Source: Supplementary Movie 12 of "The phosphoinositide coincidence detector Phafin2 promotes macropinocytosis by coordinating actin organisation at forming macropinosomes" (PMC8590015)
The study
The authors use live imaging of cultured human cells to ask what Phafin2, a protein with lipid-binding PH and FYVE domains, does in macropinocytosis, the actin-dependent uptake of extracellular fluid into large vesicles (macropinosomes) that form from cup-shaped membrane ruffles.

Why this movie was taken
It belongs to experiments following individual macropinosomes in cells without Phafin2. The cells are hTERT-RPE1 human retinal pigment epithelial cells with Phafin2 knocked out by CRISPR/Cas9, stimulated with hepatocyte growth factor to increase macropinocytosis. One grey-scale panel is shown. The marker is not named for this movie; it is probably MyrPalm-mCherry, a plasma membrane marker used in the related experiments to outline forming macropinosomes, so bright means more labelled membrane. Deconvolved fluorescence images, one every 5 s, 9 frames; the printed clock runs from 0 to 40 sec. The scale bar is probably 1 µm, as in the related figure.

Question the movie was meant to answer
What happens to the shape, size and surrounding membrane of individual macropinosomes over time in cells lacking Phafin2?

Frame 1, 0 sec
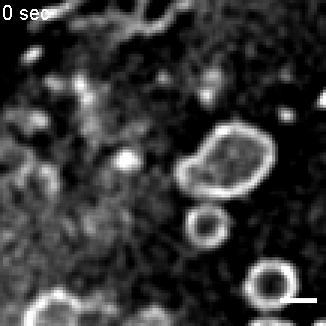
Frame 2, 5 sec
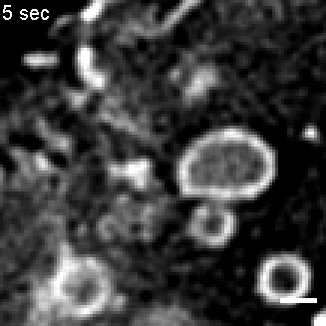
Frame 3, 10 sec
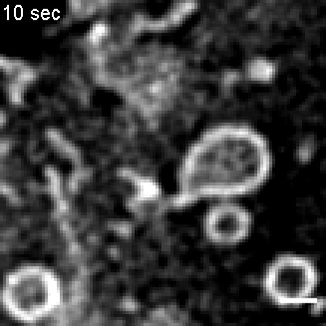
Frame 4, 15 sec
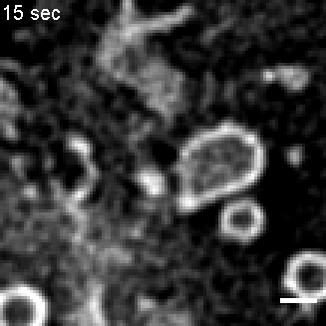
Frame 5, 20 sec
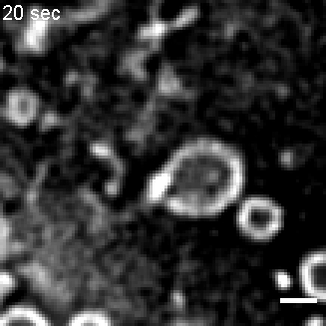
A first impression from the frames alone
The eventual exit site is marked from the first frame: lobe, corner, stalk, knob, bright body, tail. Frames: the same side of the vesicle carries the lobe at 0 s, a blunt corner at 5 s, a stalk at 10 s, a knob at 15 s, a bright body at 20 s, and the collapse tail at 25 s. The rest of the wall is mostly smooth. At 20 s a faint strand already leads from this site toward the edge, before the lumen is lost. Inference: the shape changes may be successive states of one persistent attachment, perhaps an unsevered neck or an actin-held patch, so failure may be set at least 20 s before leakage. The notes treated these as separate relaxing and pulling episodes.

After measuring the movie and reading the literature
Vesicle deforms on its later exit side
In two of two collapsing vesicles filmed in cells lacking Phafin2, a bulge or knob was visible beforehand on a side where a collapse tail later formed, but only two of three tails were foreshadowed and nothing shows that the bulge was a connection to the cell surface.

The test this idea needs, a sealing probe in cells lacking Phafin2, does not exist in these movies, and the wild-type comparison I tried proved unusable. What remains is a description of two vesicles.

In both collapsing knockout vesicles with a membrane marker (2 of 2), a bulge or knob was present earlier on a side where a collapse tail formed. By tails the score is 2 of 3, and one of three persistent projections gave none.

In Movie 12 the vesicle holds its size for 20 s, then collapses into a tail at 190 degrees. Its bulge sits at 190, 215, 215-220, 230 and 195-205 degrees beforehand. This is the same flank, not the same point: the exact exit bearing stands out in rim brightness in only 2 of 5 frames, at the 95th and 97th percentile, and is at the 62nd to 76th in the other three. The faint strand at 20 s is real; no random background segment of 2554 matches it, and the tail follows nearly the same path.

The first reader's chain from lobe to bright body does not hold as one object. An external bright body approaches from 0 s and ends 9 px from its previous position, against the wall, at 20 s; the knob would have had to jump 35 px. The link between body and site is strong at 10 s, weak at 15 s and strong at 20 s. Repeated contact with nearby membrane is my preferred reading, at about even odds. A neck that leaves the focal plane, or actin holding one side, remains possible. The track is ambiguous at 5 s spacing and the body is clipped.

In Movie 11 a knob is detected at 199-206 degrees in 11 of 12 frames before collapse and one arm follows at 201 degrees, but the other arm, at 23 degrees, had no precursor. In wild-type Movie 10, the body I first took for attached surface membrane is mostly an endosome in contact. So whether such knobs are special to failing vesicles is unknown.

The paper shows this vesicle in Fig. 5j and already says the tubules may mean the cups 'were still connected or had reconnected'. Its sealing assays use Phafin2-labelled vesicles. Closed-looking ruffles that fall back to the surface are known in macrophages, as are tubules from unclosed cups. What is left as new is small: the exit flank was deformed about 20 s ahead in one vesicle, and one of two exits was marked about 55 s ahead in the other. Cause, connection to the surface and early commitment to failure are untested.

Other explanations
(1) One unsevered neck from 0 s, sometimes out of plane, about 20%. For: constant flank, 10 s stalk, 20 s strand, long-lived knob in Movie 11. Against: weak or no link at 0, 5, 15 s; bearing moves 40 deg and back. A sub-resolution neck cannot be excluded.
(2) Actin-held patch or squeezing of a sealed vesicle, then re-fusion, about 20%. For: Fig. 6h,i and Supp. Fig. S5 show coats, gaps and Filamin A retention. Against: no actin channel in this movie. Can coexist with the best explanation.
(3) Coincidence: irregular vesicles have corners, and the edge-facing side has most ruffles, about 10%. For: only 2 of 3 tails foreshadowed, one projection without a tail, exact bearing unremarkable at 5-15 s. Against: strand and tail share a path.
Drift, repeated frames or saturation as cause of the shapes: rejected; neighbouring rings stay round.

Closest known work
Nearest: PMC8590015 (source; opened): same vesicle and tube, with the still-connected-or-reconnected alternative already stated. What is left: the same-flank deformation over about 20 s in Movie 12 and the knob over about 55 s in Movie 11. PMC8355319 (opened passages): with PI3K inhibited, closed-looking ruffles in macrophages collapse back to the surface; no exit-site tracking in the passages read. PMC8203412 (opened passages): unclosed premacropinosomes become Rab10 tubules, with FM4-64 evidence of surface continuity; those tubules move inward. PMC5013665 (opened passages): actin-generated tension shrinks fused vesicles into the surface in chromaffin cells, about 300 nm vesicles. PMC8325962 (search abstract only, not opened): Phafin2/JIP4 recycling tubules, a later stage.

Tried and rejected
Plain threshold segmentation merged neighbours; replaced by core plus polar profile. Angular product p-value: rejected, frames not independent. Wild-type Movie 10 as counter-example: withdrawn after the green channel showed mainly an endosome; automatic segmentation there had failed, so seeds were set by hand and some seeds jumped to nearby membrane (35, 45, 50, 60 s). Brightness growth of the 20 s body: not used, clipped. Filamin A Movie 18: labels the coat, not the membrane. One-object continuity from lobe to bright body: not supported by tracking. The first reader's '20 s before leakage' commitment: no probe tests it.

